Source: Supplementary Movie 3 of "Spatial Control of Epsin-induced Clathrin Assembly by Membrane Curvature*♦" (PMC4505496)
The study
The authors rebuild part of clathrin-mediated endocytosis without cells, using purified proteins on artificial membranes, and use fluorescence microscopy to ask how the adaptor protein epsin influences clathrin on membranes of different shape.

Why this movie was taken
It follows the clathrin reaction at high time resolution. Narrow lipid tubes containing PIP2 rest lightly on PEG-coated glass in a flow cell. They were first coated with rat epsin1 (200 nM) and rinsed, then Texas Red-labelled goat brain clathrin (40 nM) was flowed in. The greyscale signal is taken to be clathrin fluorescence (brighter means more clathrin); epsin and lipid are not shown. Single view, tubes running horizontally. 0.1 s per frame, printed clock 0.1 to 99.9 s. Scale bar 5 µm.

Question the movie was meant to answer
After clathrin is added, how does its signal on the tubes change over time, and how is it distributed along them?

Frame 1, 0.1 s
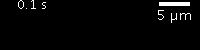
The system is a stripped-down version of the first steps of clathrin-mediated endocytosis. Its membrane is a set of narrow lipid tubes carrying PIP2, the phosphoinositide that marks the plasma membrane for coat assembly. Epsin1 is the adaptor: from other work, its ENTH domain binds PIP2 and folds an amphipathic helix into the outer leaflet, while its long disordered tail carries clathrin-binding motifs. Clathrin triskelia bind membrane poorly by themselves, so they need such an adaptor; once concentrated on the surface, their legs can interlock into a lattice. In cells that lattice helps shape a bud. Here the membrane is already highly curved, so the experiment asks how fast epsin recruits clathrin to a tube, and whether it spreads evenly or gathers into separate assemblies. By its place in the paper's numbered set, this is probably the version with HSC70, auxilin and ATP. In other work auxilin brings HSC70 to clathrin, which ATP hydrolysis then pulls off the coat (PMC4436892), so binding and removal may run together here.

At 0.1 s the tubes carry no detectable clathrin: the field is uniformly dark. Epsin and lipid are unlabelled in this view, so the epsin-coated tubes are presumably present but invisible. The most likely reading is that Texas Red-clathrin has not yet reached or accumulated on them. A few bound triskelia could still lie below the detection or display threshold, so darkness does not prove that binding is zero.

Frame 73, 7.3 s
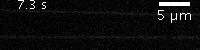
Clathrin has begun to land on the epsin-coated tubes. Both tubes are undetectable up to 2.5 s, show a faint, broken clathrin signal at 3.7 s, and by 4.9 s can be followed as thin lines across most of the field. From then to 7.3 s their signal above the surroundings grows by a further half or so, more slowly than it first appeared. The two tubes light up at about the same time and along their whole visible length, with no front moving from one end. This fits triskelia arriving from solution and being caught by epsin tails all along the membrane. The initial delay is probably the time clathrin takes to flow in; the slight rise in signal between the tubes may be free clathrin, though noise contributes.

The signal is a little uneven, but its brighter patches do not stay put from frame to frame, so no lasting clathrin assemblies can be identified yet. At this level, scattered epsin-bound triskelia and tiny lattice patches would look alike.

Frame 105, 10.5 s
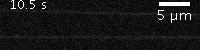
The flow cell is probably still filling with clathrin, while the tubes gain little that can be measured. From 7.3 to 10.5 s the signal between the tubes rises gradually from near black to a faint, even haze, a steadier change than the flicker between neighbouring frames. This strengthens the earlier suggestion that free Texas Red-clathrin is building up in the solution, though some protein sticking to the PEG-coated glass would look similar.

Both tubes remain thin, continuous but weak lines, and against the rising haze they stand out no more clearly than before. Part of any brightening along them may therefore come from clathrin in solution rather than on membrane. The tubes became visible while the haze was still very faint, as expected if epsin tails concentrate clathrin from a dilute supply. Brighter patches still shift from frame to frame, so no stable nucleus of lattice growth can be identified. Binding is probably still sparse, with the supply not yet at its full 40 nM.

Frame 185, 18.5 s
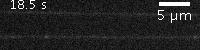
On one tube, a clathrin-rich spot now stands out and lasts, the first signal here that can be followed as a single object. It is faintly detectable from about 11.5 s, moves some 1.6 µm one way until 13 s, then turns and slides about 4.5 µm the other way by 18.5 s, at roughly 0.8 µm/s. Whatever holds this clathrin is therefore not pinned to the glass. It could be several epsin-bound triskelia joined into a small lattice, drifting with the fluid membrane under the push of buffer flow. A pre-formed clathrin aggregate, or a moving bulge with extra membrane, would look similar. Diffusion alone is possible, but the long run in one direction makes drift more likely; the early turn, at about 1 µm/s, means that whatever pushes the spot does not push steadily. The spot does not clearly brighten as it travels, so lattice growth is not yet shown.

Elsewhere both tubes stay weak and nearly continuous. The haze between them keeps rising slightly, consistent with clathrin still accumulating in solution. Another spot near the opposite end of the same tube at 18.5 s is too brief to judge.

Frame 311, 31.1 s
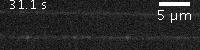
Clathrin on one tube now sits in several discrete, mobile assemblies above the weak continuous coat. A second spot is clear by 24.9 s and a fainter third by about 27.5 s. The spots reverse together: the first, which had slid on until about 22 s, goes back some 3 µm between 24 and 26 s at about 1.6 µm/s, and the second also moves back until 26 s. Both then turn and travel in the former direction at roughly 0.7-0.9 µm/s, staying about 16 µm apart; the third moves with them. Such joint motion argues against independent diffusion and probably means that buffer flow is carrying the membrane, with its epsin and clathrin, along the tube. This reversal comes about 13 s after the turn that began near 11.5 s, so the flow itself may be cyclic.

The first spot stays trackable through the reversal, so it is one object and not a replacement. Its clathrin signal above the coat is about a quarter higher at 25-30 s than at 15-20 s, with no visible neighbour joining it: a modest gain that fits added triskelia, though focus or noise may contribute. The second spot flickers but holds the same average signal. Small lattices and captured aggregates both remain possible. The other tube stays faint and without lasting spots, so clustering is uneven between tubes.

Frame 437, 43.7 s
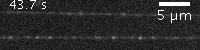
Clathrin on the tube with earlier spots is now concentrating at many sites. About four or five spots become eight or nine by 43.7 s, and several are sharper than before. The weak coat between them has also thickened since 31 s, by about a quarter here and by nearly half on the other tube. Epsin-bound triskelia are probably joining into small lattices at scattered points, each new triskelion held by both adaptor and neighbours. The first spot now carries roughly 40-60% more clathrin signal than at 15-20 s without a visible joining event, which favours added triskelia, although focus may contribute; capture of pre-formed aggregates remains possible. The dimming at 33.3 s looks like defocus.

From 35.3 to 43.7 s, three prominent spots keep spacings of about 6 and 10 µm. They barely move until 37 s, shift back together by 2.2-2.8 µm by 39.3 s, then resume their former direction. This is the third such reversal, each starting about 13 s after the last, so a rhythmic flow in the chamber is the likeliest driver, with membrane tension a weaker alternative. Another spot, entering later, closes on them by about 3 µm from 40.1 to 43.7 s, so the motion is not rigid.

The other tube, previously without lasting spots, now shows one from about 40 s, sliding the same way at 1.2-1.5 µm/s, with weaker ones beside it, so it may be following later.

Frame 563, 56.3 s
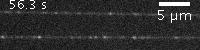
The other tube has now clearly joined in, although its first spot fades from view near 45 s, perhaps by release or by spreading into the coat. A neighbour several micrometres away takes over as the lasting assembly and persists to 56.3 s, with one or two weaker spots by the end. On the first tube the count stays near eight, so visible nucleation has slowed there, while the weak coat persists.

The spots on both tubes slide the same way until about 48 s, nearly stop by 50 s, shift back together until 52.5 s, resume their former direction for 3 s, then reverse again from about 55.5 s. The reversal near 50 s keeps the 13 s rhythm; the one at 55.5 s comes early. Reversals shared by two tubes favour a common cause, probably buffer flow, over tension within one tube. Distances differ (about 2.1 µm on the other tube, 0.6-1.7 µm on the first), so a moving stage alone cannot explain it. One faint spot on the first tube stops near 52.5 s and no longer follows the others, probably held locally.

On the first tube, two spots about 2 µm apart close to 1 µm by 45.7 s and meet near 47 s. A single brighter spot then travels through two reversals to 56.3 s. The assemblies have probably joined, so clathrin at one site can rise by merging as well as recruitment, although two lattices too close to resolve cannot be excluded.

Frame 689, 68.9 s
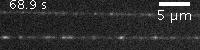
Clathrin on the tubes is now being brought together as well as recruited. On the tube with more assemblies, two spots about 0.7 µm apart at 58.5 s travel as a pair until 60.5 s. From 62.5 s only one bright spot follows the same path, still single at 68.9 s and carrying more clathrin signal than before. This is good evidence for joining, although the meeting falls within a brief defocus near 61 s and two lattices could simply lie too close to resolve.

Spots on both tubes now move opposite to their earlier long drift, and without another reversal. By 64.7 s the first tube's main spots have moved about 2.6-4.2 µm, and by 68.9 s they have almost stopped; one on the other tube has gone 5.6 µm and is still moving at about 0.35 µm/s. The rhythm is lost and the speed decays smoothly, as expected if buffer flow has stopped and the stretched membrane is relaxing, though the flow itself is not seen.

Two spots on the first tube do not share this motion: one has stayed put since about 52.5 s, another since about 57 s, while others are still sliding. Something local, perhaps contact with the glass, must hold them. A moving assembly has come up against one of these held spots, making a clathrin patch about 1-2 µm long, probably several crowded lattices.

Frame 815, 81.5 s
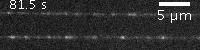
Clathrin on the tube with more assemblies now behaves as a crowd that is partly held in place. Four central assemblies barely shift (0.1-0.4 µm), while two upstream, in the sense of the present drift, creep about 0.6-1.1 µm toward them and one downstream moves about 1.2 µm away. This creep, 0.1 µm/s or less, is the tail of the decaying motion begun near 55.5 s, so fading drive explains part of the slowing. It cannot explain why neighbours on one tube differ, so local holding, by membrane touching the glass or crowding of lattices, is still needed. The other tube is less restrained: one of its assemblies advances about 3.6 µm in the same time. The bright central spot, probably the merged one, stays single, which strengthens the case for joining, but it shows no lasting gain in brightness. The long patch beside it, where separate peaks appear between 73.1 and 77.3 s, looks more compact by 81.5 s.

The other tube is catching up, from about three distinct spots to six or seven. Two of them, about 1.6 µm apart at 73.1 s, blur into a streak and then a brighter patch about 1 µm long, probably two or more lattices meeting. Weak signal persists between spots, so clustering has not emptied the thin coat.

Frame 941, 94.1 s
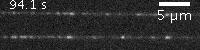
Clathrin assemblies on the first tube are crowding behind sites that hold firm. From 81.5 to 94.1 s the bright central spot does not measurably move and the large patch upstream of it shifts only about 0.3 µm, while two spots downstream advance about 0.5-0.8 µm. So different points on one tube hold clathrin differently, probably through local contact with the glass or crowded lattices. The large patch also gains signal, about a tenth to a sixth over the interval, while the central spot stays nearly level, so it probably still gathers triskelia or small neighbours. Near the upstream end, two main spots become a cluster of about four, partly because a broad assembly sheds a smaller one that moves away from it.

On the other tube, several spots creep 0.7-1 µm the same way while small assemblies jump between them. One crosses about 2.5 µm in 2 s and reaches the brightest cluster near 84-85 s; another backs into it near 90 s, against the general creep. That cluster brightens as they arrive, so joining or crowding accounts for at least part of the gain. The patch I read as lattices meeting comes apart instead: one member leaves from about 83 s, travelling some 3.5 µm in 5 s, while the other stays. Jumps in both directions among held neighbours point to independent motion, not flow. Weak clathrin persists between assemblies on both tubes.

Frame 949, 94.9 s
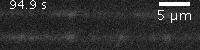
The clathrin coat has probably not changed: both tubes most likely went out of focus. At 94.5 s the assemblies are still compact and in place, but by 94.9 s every one has dimmed and broadened, across the tube as well as along it. The bright central spot, the two downstream spots and the upstream cluster on the first tube survive as faint blurs within a few tenths of a micrometre of where they were, and so does the main patch on the other tube.

HSC70 and auxilin are probably present, so real clathrin loss has to be considered. But loss should shrink or remove spots without widening them, and would be unlikely to strike all assemblies on two separate tubes within 0.4 s. On the first tube the clathrin signal summed across its width stays within a few percent while its peak halves, so the light has spread and not gone. Both tubes lifting off the glass together would look similar, but a focus shift is simpler. Sharp spots returning at the same sites would confirm this.

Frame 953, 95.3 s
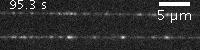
The clathrin coat came through the dimming intact, which confirms the focus explanation. Assemblies on both tubes are still broad and faint at 95.1 s, then all turn compact and bright together by 95.3 s. The first tube's central spot, its large upstream patch and a bright downstream spot reappear within about 0.3 µm of their blurs, as does the main cluster on the other tube. Clathrin at tens of nanomolar could not rebuild so many assemblies at the same sites within 0.2 s, so neither release nor new recruitment is needed. A brief lift of both tubes off the glass is less likely but not excluded.

The sharper view shows how the clathrin is arranged. On the other tube, the main cluster resolves into about four spots some 0.6-1 µm apart, so these lattices are crowded rather than fused. The first tube's large patch stays a single body about 1 µm long, so joining there remains possible. Weak clathrin still links the assemblies on both tubes.

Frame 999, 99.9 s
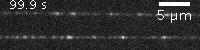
Clathrin on both tubes is still being rearranged, with little sign of net gain or loss. On the first tube, the central spot and the large patch keep their places, while the upstream spots creep about 0.2-0.5 µm toward that patch. The bright downstream spot instead ends about 0.4 µm back, although unresolved neighbours trading brightness could mimic this.

On the other tube, the crowded cluster ends as two compact patches about 2.6 µm apart. This supports crowding over stable fusion, since the lattices there keep regrouping. One spot advances about 0.7 µm while its downstream neighbour holds, so clathrin is probably held unevenly on this tube too.

By the end, epsin-coated membrane carries a weak, nearly continuous clathrin signal with discrete mobile assemblies along it. On the first tube the weak coat has changed little since about 43 s, so most clathrin gained since then sits in the assemblies. If HSC70, auxilin and ATP are present, as is likely, they have not prevented net accumulation. Other cell-free work finds that HSC70 drives clathrin exchange and slows assembly without stopping it (PMC6781453); here exchange cannot be seen, because loss and replacement would cancel in this signal. The gains of single assemblies are modest, and merging, recruitment and captured aggregates remain hard to separate.

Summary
Epsin1, bound to PIP2 on narrow membrane tubes, captures clathrin triskelia from solution, and the triskelia can then interlock into lattices. By its place in the numbered set, this is probably the version with HSC70, auxilin and ATP, so clathrin may be removed as well as added. Clathrin was undetectable until about 3 s, probably while it flowed in, then covered both tubes as weak, nearly continuous lines by 4.9 s, with no front. A lasting spot appeared at about 11.5-13 s on one tube, which carried eight or nine by 43.7 s. The other tube gained its first clear spot near 40 s and six or seven by 81.5 s. Until about 55 s the assemblies slid one way at roughly 0.4-0.9 µm/s, interrupted by reversals about every 13 s, which both tubes shared once both carried trackable spots. From 55.5 s they moved the opposite way and slowed smoothly, nearly stopping on the first tube by about 70 s, while some stayed held at fixed sites. Two pairs probably joined, but other clusters came apart. A dimming at 94.9 s was defocus: the summed signal was unchanged and the same assemblies returned by 95.3 s.

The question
The movie answers this partly. Clathrin signal rises from nothing (0.1 s) to thin, weak lines, then becomes unevenly distributed: a few spots at 18.5 s, many on one tube and few on the other at 56.3 s, and many on both at 94.1 and 99.9 s. On the first tube the weak coat rises until about 43 s and then nearly levels off, while the total on the tube grows by about 40%, so later gains go mostly into the assemblies. Some followed spots gain clathrin: the first by about half between 15-20 and 35-40 s without visible joining, another nearly doubles from 25 s to the end, partly through joining. Focus, merging and captured aggregates still limit what this says about lattice growth. Assemblies clearly accumulate despite any HSC70 and auxilin. The companion movie without them ends brighter but is already brighter at 10 s, so it does not isolate their effect. Without epsin or lipid signal, or a control without epsin, epsin's role is inferred.

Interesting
First, clathrin assemblies ride back and forth about every 13 s, and the companion movie shows the same rhythm followed by the same slow return. The driver is therefore unlikely to be uncoating; cyclic buffer flow that later stops, letting the membrane relax, is the best guess. I am confident of the movement, moderately of the cause. Recording the pump while imaging labelled lipid and epsin would test it.

Second, assemblies meet with different outcomes: pairs became single spots near 47 and 61 s and stayed so, whereas on the other tube members joined and left clusters after 82 s and one cluster ended as two patches. Lattices may sometimes join and sometimes only crowd. Confidence is low at this resolution; two clathrin colours or super-resolution would show whether they fuse.

Third, the tubes differ by roughly 30 s in forming lasting spots, though clathrin reached both together, and some spots held firm while neighbours slid. Tube radius, epsin density or glass contact could set where lattices form and stop. This is a guess from two tubes; measuring radius and epsin on many tubes would test it.

